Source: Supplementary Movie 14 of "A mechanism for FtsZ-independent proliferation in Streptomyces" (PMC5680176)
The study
The authors compare wild-type Streptomyces venezuelae, a bacterium that grows as branching filaments (hyphae) extending from their tips, with a mutant lacking the cell division gene ftsZ. They film growth and the response to damage of the cell wall.

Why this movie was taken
It is wild-type example 1 of the continuous lysozyme experiments. Wild-type spores were loaded into a CellASIC ONIX microfluidic chamber and grown in TSB medium at about 32 °C. Lysozyme, an enzyme that attacks the peptidoglycan wall, was supplied continuously at increasing concentration (0, 1, 10, 100, up to 1000 µg/ml); the times of the steps are not given. Single panel, phase contrast, ×100 objective, no fluorescent marker; grey level reflects optical density. Images every 5 min, 100 frames (about 8 h if none are missing). No clock, scale bar or labels are seen in the first and last frames. The paper does not identify the rounded granular objects repeated across the field.

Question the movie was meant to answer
How do wild-type hyphae grow and respond to lysozyme, and where and when do any changes appear?

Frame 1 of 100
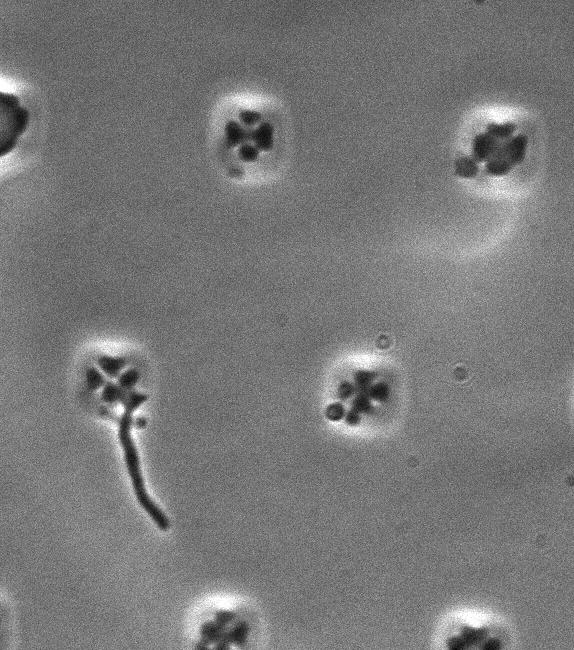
The system is a young *Streptomyces venezuelae* germling, a single main hypha that has already left its spore and is in vegetative growth. It emerges beside one of the granular objects, which probably hides the parent spore. Those objects recur at nearly regular spacing, so they are more likely chamber supports than cells, although a few small round bodies beside them could be ungerminated spores.

In *Streptomyces*, DivIVA-based polarisome complexes at the hyphal tip are known to direct insertion of new peptidoglycan there, so the filament lengthens from its end while the older lateral wall stays largely inert. Branches arise when new polarisomes form along the side. Occasional FtsZ-dependent cross-walls divide the hypha into connected compartments, and growth does not require them. The peptidoglycan mesh bears the turgor.

Lysozyme cuts the glycan strands of that mesh, so the experiment asks whether synthesis and repair can keep pace as the dose rises, and whether the tip, the lateral wall or the cross-walls give way first.

For now the hypha looks intact: it is evenly phase-dark, as expected of dense, retained cytoplasm, with near-uniform width, a gentle bend and a rounded free tip. It has no bulge or pale, emptied segment, and no branch along its free length; a short dark stub at its base, against the support, could be a second outgrowth starting. Phase contrast cannot exclude cross-walls, and one frame cannot show the growth rate.

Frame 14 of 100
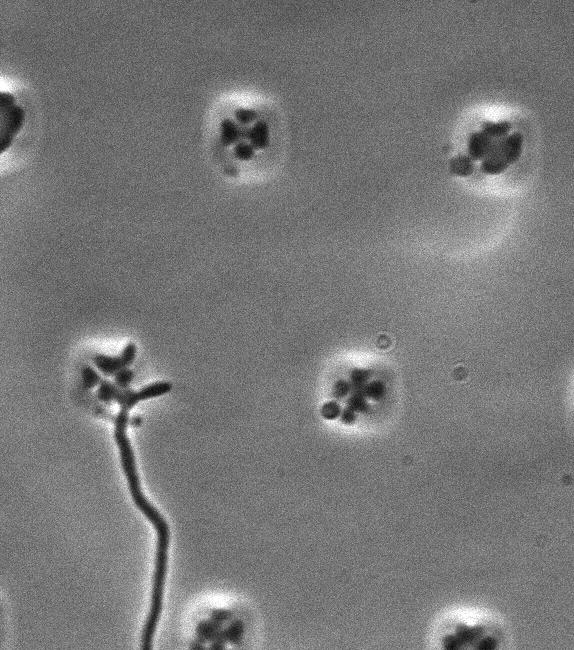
The hypha is growing by polar extension, and the germling now has more than one growing end. Its main tip turned early, then advanced at a nearly steady pace until it left the field. The older bends keep their shape and spacing behind it, and the turn remains as a fixed kink. This supports wall insertion at the tip, with a largely inert lateral wall recording the tip's past path.

A second outgrowth, from the dark stub near the base, lengthened steadily, but at only about a quarter of the main tip's pace. It could be a branch or a second germ tube, since the spore is hidden. A third projection later emerged from the far side of the same support, its origin also unclear. Each probably carries its own polarisome.

No hypha bulges, pales or bursts, so wall synthesis keeps pace with whatever lysozyme is present, possibly none yet.

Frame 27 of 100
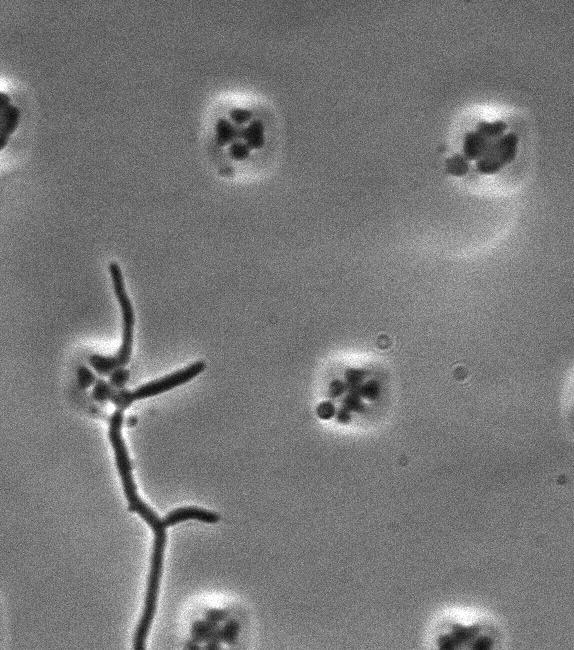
The mycelium is multiplying its growing ends, because old lateral wall has begun to branch. Between frames 18 and 21 a new tip broke out at the main hypha's sharp kink. It has since lengthened steadily into a curved branch, at a pace similar to or slightly above that of the hypha growing from the far side of the support. A second small bump, at the bend nearer the base, has barely grown.

Both sites lie on the outer side of bends. In other work, polarisomes that split from the tip leave DivIVA foci along the wall that later seed branches, and the outer side of bends is often favoured. A focus left as the tip turned probably matured here.

The far-side hypha sped up after about frame 18, whereas the thicker outgrowth near the base advances about half as fast, so the tips differ in their wall-building rate.

The older wall's outline looks slightly uneven, but no segment pales or bursts, so no lysozyme damage is evident.

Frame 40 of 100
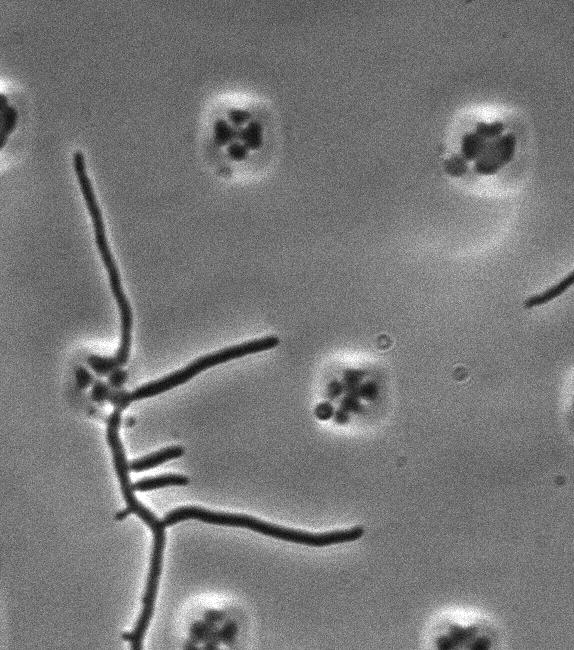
The mycelium keeps adding growing ends by activating new sites along its oldest wall. Two side branches broke out almost together, around frames 27–29, between the base and the kink, and lengthened steadily side by side. The unevenness I noted there was probably their start. They lie on a nearly straight stretch, so outer bends are not required; dormant DivIVA foci left along the wall remain a plausible source. The stalled bump at the bend resumed growth only after about frame 36, and another short projection has appeared on the main hypha near the field edge, as if foci mature at different times.

The kink branch is the fastest measurable tip, extending almost twice as fast as the thick basal outgrowth and turning near the end. Another hypha entered from outside after about frame 31, then its tip stopped advancing between frames 38 and 40, too briefly to call damage.

All hyphae remain dark and cylindrical, so wall synthesis still outpaces any lysozyme attack.

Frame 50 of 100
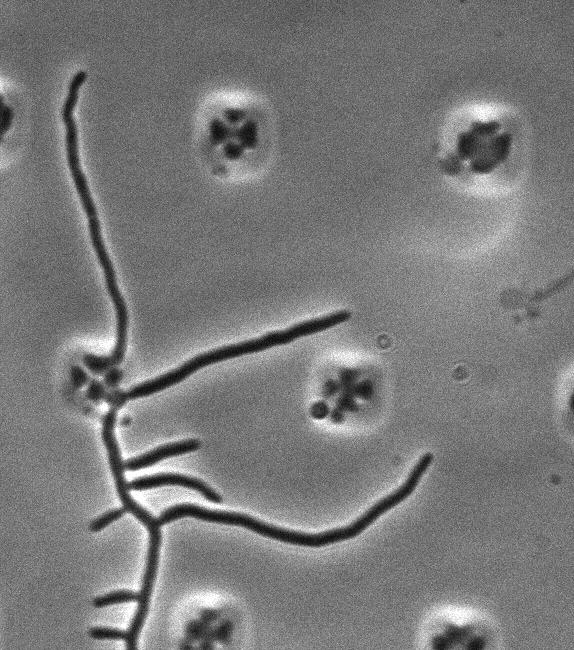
One hypha has now lysed at its tip, while its neighbours hold their contents but mostly slow down. The hypha that entered from outside never resumed growth. A small protrusion appears at its end in frame 42, and by frame 43 a pale rounded body and irregular material have come out; the rounded body enlarges as the visible length loses its dark cytoplasm, leaving a faint remnant. Turgor probably drove cytoplasm out where the wall failed, some of it perhaps still within membrane. The arrest I hesitated to call damage at frame 40 probably preceded this failure. It fits lysozyme outpacing synthesis at the tip, where the wall is youngest, but a single lysis does not prove the cause.

The kink branch, the far-side hypha and the paired side branches all advance more slowly after about frame 45, some at roughly half their earlier pace, whereas the basal outgrowth slows little. Some tips now look narrower. A rising dose is plausible, though its timing is unknown.

Branching continues: the bump at the bend lengthened, as did two branches near the field edge, although the lower of these two nearly stops from about frame 47. Polarity and wall synthesis still work at most of these sites.

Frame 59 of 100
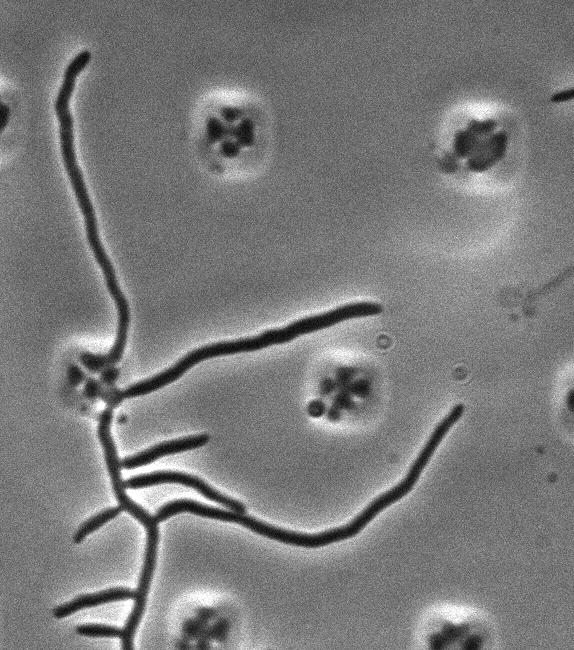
The mycelium survives this interval with no further lysis in view, but its tips respond unequally. The kink branch still advances fastest and fairly steadily. The far-side hypha and the basal outgrowth both slow markedly from about frames 52–53: the basal outgrowth falls from nearly the kink branch's pace to about half of it, and the far-side tip to about a quarter, as its apical stretch becomes thicker. Wall there may be yielding sideways, or synthesis may be less tightly confined to the pole. Mild lysozyme weakening is possible; the older stem does not thicken to match, so focus alone is an unlikely explanation.

Among the young side branches, the upper one near the field edge lengthens steadily, whereas the lower one hardly moves until about frames 58–59, when it begins to extend again. A tip can therefore recover, and the arrest before lysis was not inevitably terminal. The lower of the paired branches meets the kink branch around frames 56–57 and continues along it without visible fusion.

Another dark hypha enters by frame 56, while the lysed one remains an empty remnant. Retained cytoplasm elsewhere shows that these walls still hold turgor, so any damage is local rather than general.

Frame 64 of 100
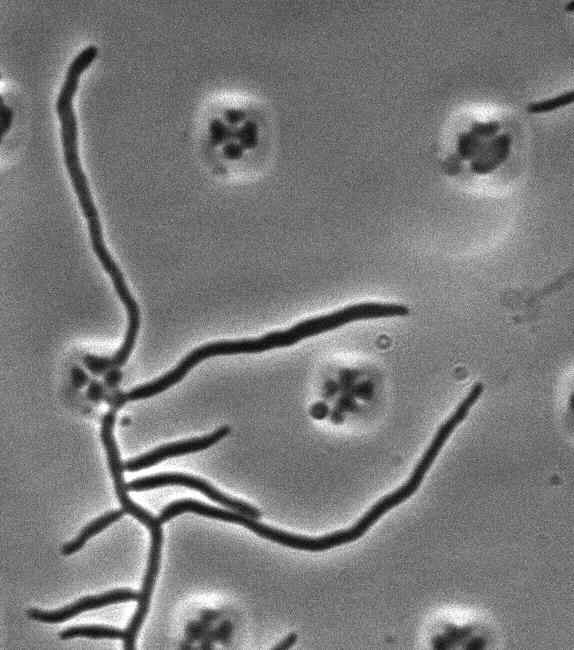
The mycelium is still extending at nearly every visible end, and the lead is no longer held by one tip. The basal outgrowth has recovered from its slowdown and almost matches the kink branch, and the upper branch near the field edge keeps pace too. The lower one, nearly stalled before, now lengthens at over half that pace, so its recovery is real. The upper paired branch also speeds up, turning slightly from about frame 61.

Several advancing ends, most clearly the basal outgrowth and upper paired branch, are narrower than the wall just behind them. In the basal outgrowth the apex has kept almost its earlier width while the wall behind it has widened by roughly a sixth since about frame 54, so mild yielding of lateral wall probably causes most of the taper. In the upper paired branch, polarisomes working over a smaller cap remain a plausible explanation.

The far-side hypha is the exception: its tip creeps at under a third of the kink branch's pace, while its apical stretch keeps thickening and stays mostly dark. Its older part also bows outward near the base. Expansion has probably shifted from the tip to weakened wall behind it, which still holds turgor. It could recover or fail.

The lower paired branch still tracks the kink branch slowly. New hyphae enter, and none visibly lyses, so any lysozyme stress remains tolerable here, though the current dose is unknown.

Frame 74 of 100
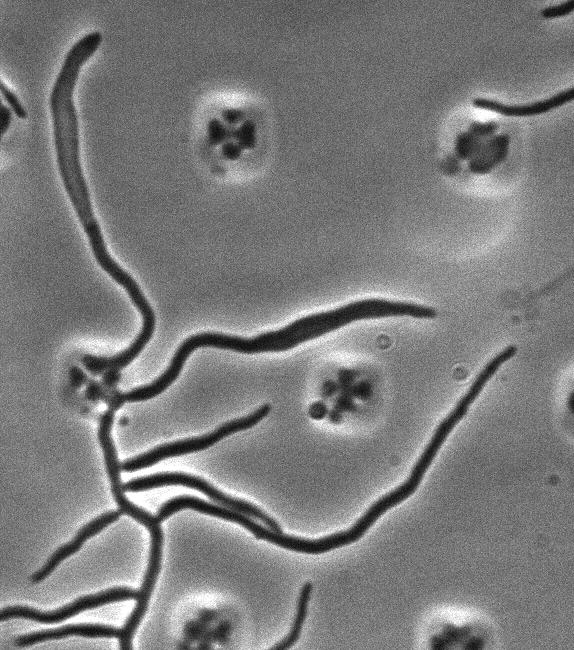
The lateral wall is now clearly yielding behind two tips, most strongly in the far-side hypha. Its already thickened subapical stretch widens further, to nearly twice its width at frame 50, and pales progressively from about frames 65–66 without visible spillage, while the extreme tip stays darker. Widening came before paling, as expected if weakened wall stretches and entering water dilutes the cytoplasm, though slow leakage is possible. By about frame 70 the pale stretch ends abruptly against dark, narrow cytoplasm, suggesting that a cross-wall protects the older compartment, although no septum is clearly resolved.

The basal outgrowth swells in a middle stretch, with slight paling late, while its narrow tip continues but slows to about a third of the kink branch's pace after frame 69. Its wall is widening well behind the zone of polar growth. Both hyphae also bow more near their bases, as if expanding wall pushes lengthwise too.

Lysozyme probably attacks wall beyond the reach of polar synthesis, but unevenly: side branches and incoming hyphae keep extending, dark and narrow. The kink branch even forms a small bud around frames 66–68, opposite the lower paired branch's tip, although it then stays a stub.

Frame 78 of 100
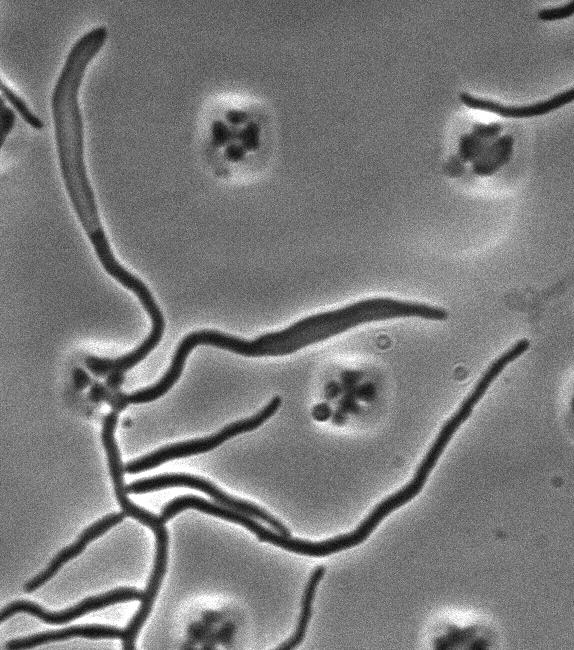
The lateral wall keeps yielding in the same two hyphae, and the basal outgrowth is now following the far-side hypha's course. Its swollen stretch pales progressively to a fairly abrupt edge with the narrow, dark basal part. This second sharp limit strengthens the idea that cross-walls separate a diluting apical compartment from intact older ones, though no septum is visible. Its narrow tip still advances, so polar synthesis continues while the wall behind it stretches.

The far-side compartment widens and pales further, and also lengthens: its extreme tip moves outward while its dark boundary is displaced toward the base. The older part bows more, as if turgor-driven expansion were pushing it backward and buckling it. With no visible spillage, water uptake remains more likely than rupture.

The kink branch, long the fastest tip, drops to about half its earlier pace, so the basal outgrowth's slow tip now moves at roughly 60% of its rate, the upper paired branch keeps level with it, and incoming hyphae outrun it. All of these stay dark and narrow. Swelling is still confined to particular compartments, possibly through differences in wall age or local repair, but growth of an intact-looking tip is now falling too.

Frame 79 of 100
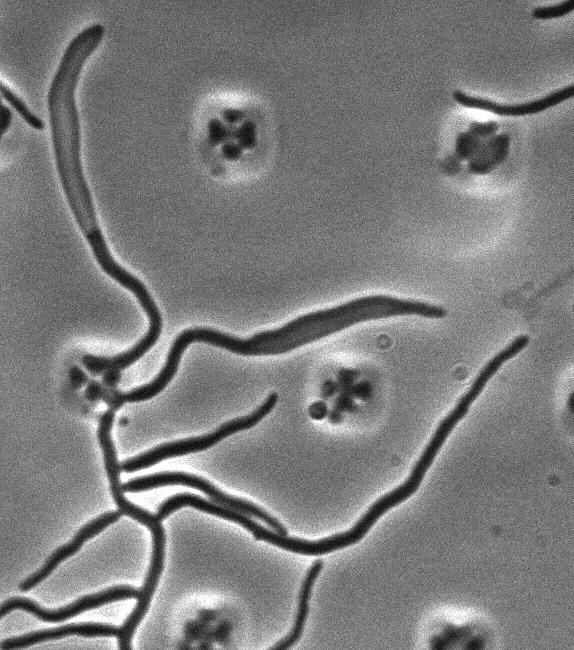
The system changes little in these five minutes, and no new compartment fails. After allowing for a slight shift of the whole field, the kink branch and the incoming hyphae still advance by a small, visible step while staying dark and narrow, so their polar wall synthesis is still working. The basal outgrowth's narrow tip and the upper paired branch gain less, too little over one interval to show that they are slowing.

The two swollen compartments keep their contents and go on expanding in small steps. The far-side compartment lengthens by about 2%: its tip moves slightly outward, while the dark-to-pale boundary stays sharp and shifts perhaps slightly toward the base. The basal outgrowth's swollen stretch enlarges by a few per cent and pales slightly, much as over the preceding frames. Yielding is therefore gradual at this timescale, unlike a burst, which fits slow wall loosening and water uptake with the membrane probably still holding. Cross-walls at those limits remain an inference, since no septum is resolved.

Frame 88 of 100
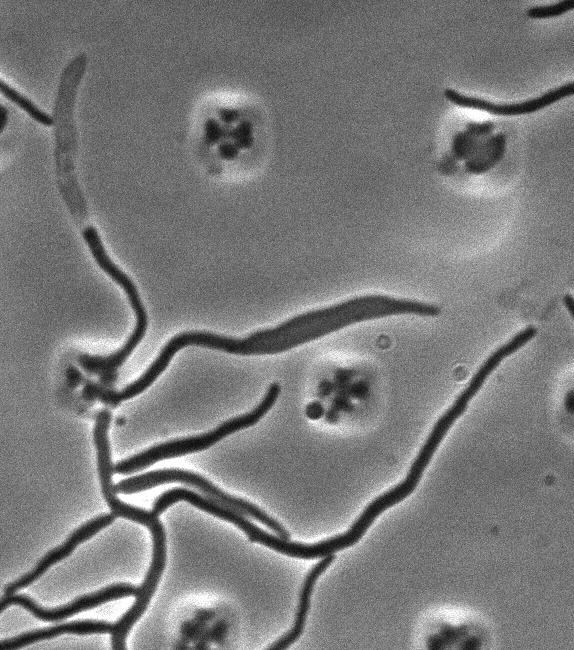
The far-side hypha's swollen apical compartment has ruptured, probably because lysozyme-thinned wall failed under turgor. In the single interval between frames 79 and 80 it abruptly paled, narrowed and shortened by about a fifth, its tip recoiling toward the base, then stayed a mottled remnant. This recoil fits an elastically stretched wall losing pressure, although the breach itself is not visible.

The older compartment stays dark and blunt-ended right up to the remnant, which strongly supports a sealed partition. An FtsZ-dependent cross-wall is the likeliest; cross-membranes, reported to form barriers in *Streptomyces* independently of FtsZ (PMC4909990), are another candidate. The older part also relaxes its bow, consistent with my idea that the expanding compartment was pushing backward.

Other hyphae change over the same step. The basal outgrowth straightens near its base and keeps its grey contents, but its swelling and its tip both practically stop, and one incoming hypha that had advanced quickly almost halts. A shared change in the chamber, such as a dose step, is therefore possible. The kink and upper paired branches creep forward until about frames 83–85, then nearly stall, so polar synthesis is now probably failing more widely. One hypha still advances to meet the kink branch and another to reach the remnant. The oldest stem and lower paired branch look slightly wider and paler, perhaps early yielding.

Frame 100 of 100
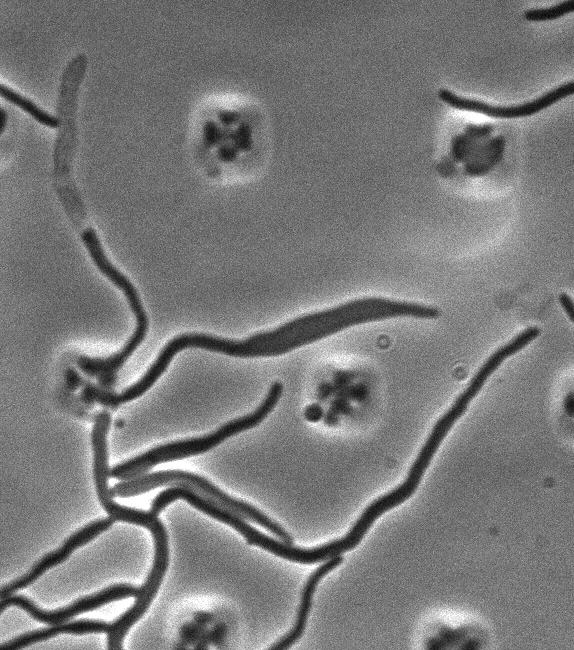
The mycelium ends the movie almost growth-arrested but mostly unlysed, with wall yielding slowly in its oldest region. The kink branch, upper paired branch and incoming hyphae gain very little over this hour, and the basal outgrowth's tip stays put. Even the hypha that reached the kink branch only edges alongside it. Polar synthesis is therefore severely slowed, probably by rising lysozyme, although nutrient limitation or general stress cannot be excluded.

The lower paired branch widens and pales gradually, and late on the upper branch's base pales too. The adjoining stem is displaced slightly outward, as if these expanding branches push on it. This strengthens the early yielding I suspected at frame 88 and places it in lateral wall, away from active tips.

The basal outgrowth's swollen compartment neither enlarges clearly nor bursts, so weakened wall can hold turgor for a long time. Beside the emptied remnant, the far-side hypha's older compartment remains dark, indicating a durable seal, probably a FtsZ-dependent cross-wall. Damage thus appears compartment by compartment, though recovery or regrowth remains untested here.

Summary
The *Streptomyces* mycelium grows by building wall at hyphal tips while older lateral wall stays largely fixed. Over the first 3.3 h (to frame 40), the germling extended two more hyphae near its base, then branched at a kink (about 1.4–1.7 h) and along its stem (about 2.2 h). Around 3.4–3.5 h (frames 42–43), a hypha from outside the field lysed at its stalled tip, and several others slowed after about 3.7 h. From about 4.3 h (frame 52), the far-side tip slowed while the wall behind it thickened; it began to pale at about 5.4 h (frames 65–66). The basal outgrowth followed, while narrow tips elsewhere kept extending. At 6.5–6.6 h (frames 79–80), the far-side compartment ruptured within one interval, but its older neighbour stayed dark. By about 7 h extension had nearly stopped, and until 8.25 h the lower paired branch and oldest stem slowly widened and paled. Lysozyme probably weakened wall faster than it was repaired, while cross-walls probably limited each failure to one compartment.

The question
The movie answers partly. Wild-type hyphae grow at their tips and branch along older wall (frames 1–40). Damage appears in two forms: early lysis at one tip (frames 42–50), and later swelling, mainly of lateral wall behind tips (frames 52–79), which ends in rupture in one compartment (frames 79–80). Growth then nearly stops, but most hyphae keep their contents to frame 100. The abrupt limit between emptied remnant and dark cytoplasm (frames 80–100) strongly suggests that cross-walls contain damage. In the paper's second wild-type movie a hypha likewise empties up to a sharp, dark neighbour, whereas in a Δ*ftsZ* movie under the same maximal dose nearly the whole connected microcolony pales within about 10 min. These fit containment by FtsZ-dependent cross-walls. Still, no septum is resolved here, FtsZ-independent cross-membranes (PMC4909990) are not excluded by this movie alone, and dose timings and an untreated control are absent, so dose sensitivity cannot be established.

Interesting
1. The swelling far-side compartment displaced its dark boundary toward the base and bowed the older hypha, and both the remnant and the bow relaxed at rupture (frames 60–80). Lysozyme-softened wall may stretch elastically lengthwise as well as sideways. I am fairly confident of the motion, less of the cause: over the same interval the basal outgrowth straightened and stopped swelling and an incoming hypha almost halted, so a change in the whole chamber may have contributed. Osmotic shocks with fluorescent wall labelling could separate reversible stretch from new growth.

2. The basal outgrowth's narrow tip advanced while the wall behind it widened (frames 56–79). Fresh polar wall may resist lysozyme or be replaced quickly, leaving older wall vulnerable. Confidence is moderate, since another hypha lysed at its tip. Pulse-chase with fluorescent D-amino acids plus DivIVA imaging would relate wall age to swelling.

3. Compartments in the same chamber met different fates: rupture, stable swelling, or dark arrest (frames 78–100). Differences in septation, wall age or repair could explain this. The variation is clear, its cause speculative. FtsZ and membrane reporters, many hyphae, and lysozyme washout would test containment and whether arrested tips can regrow.

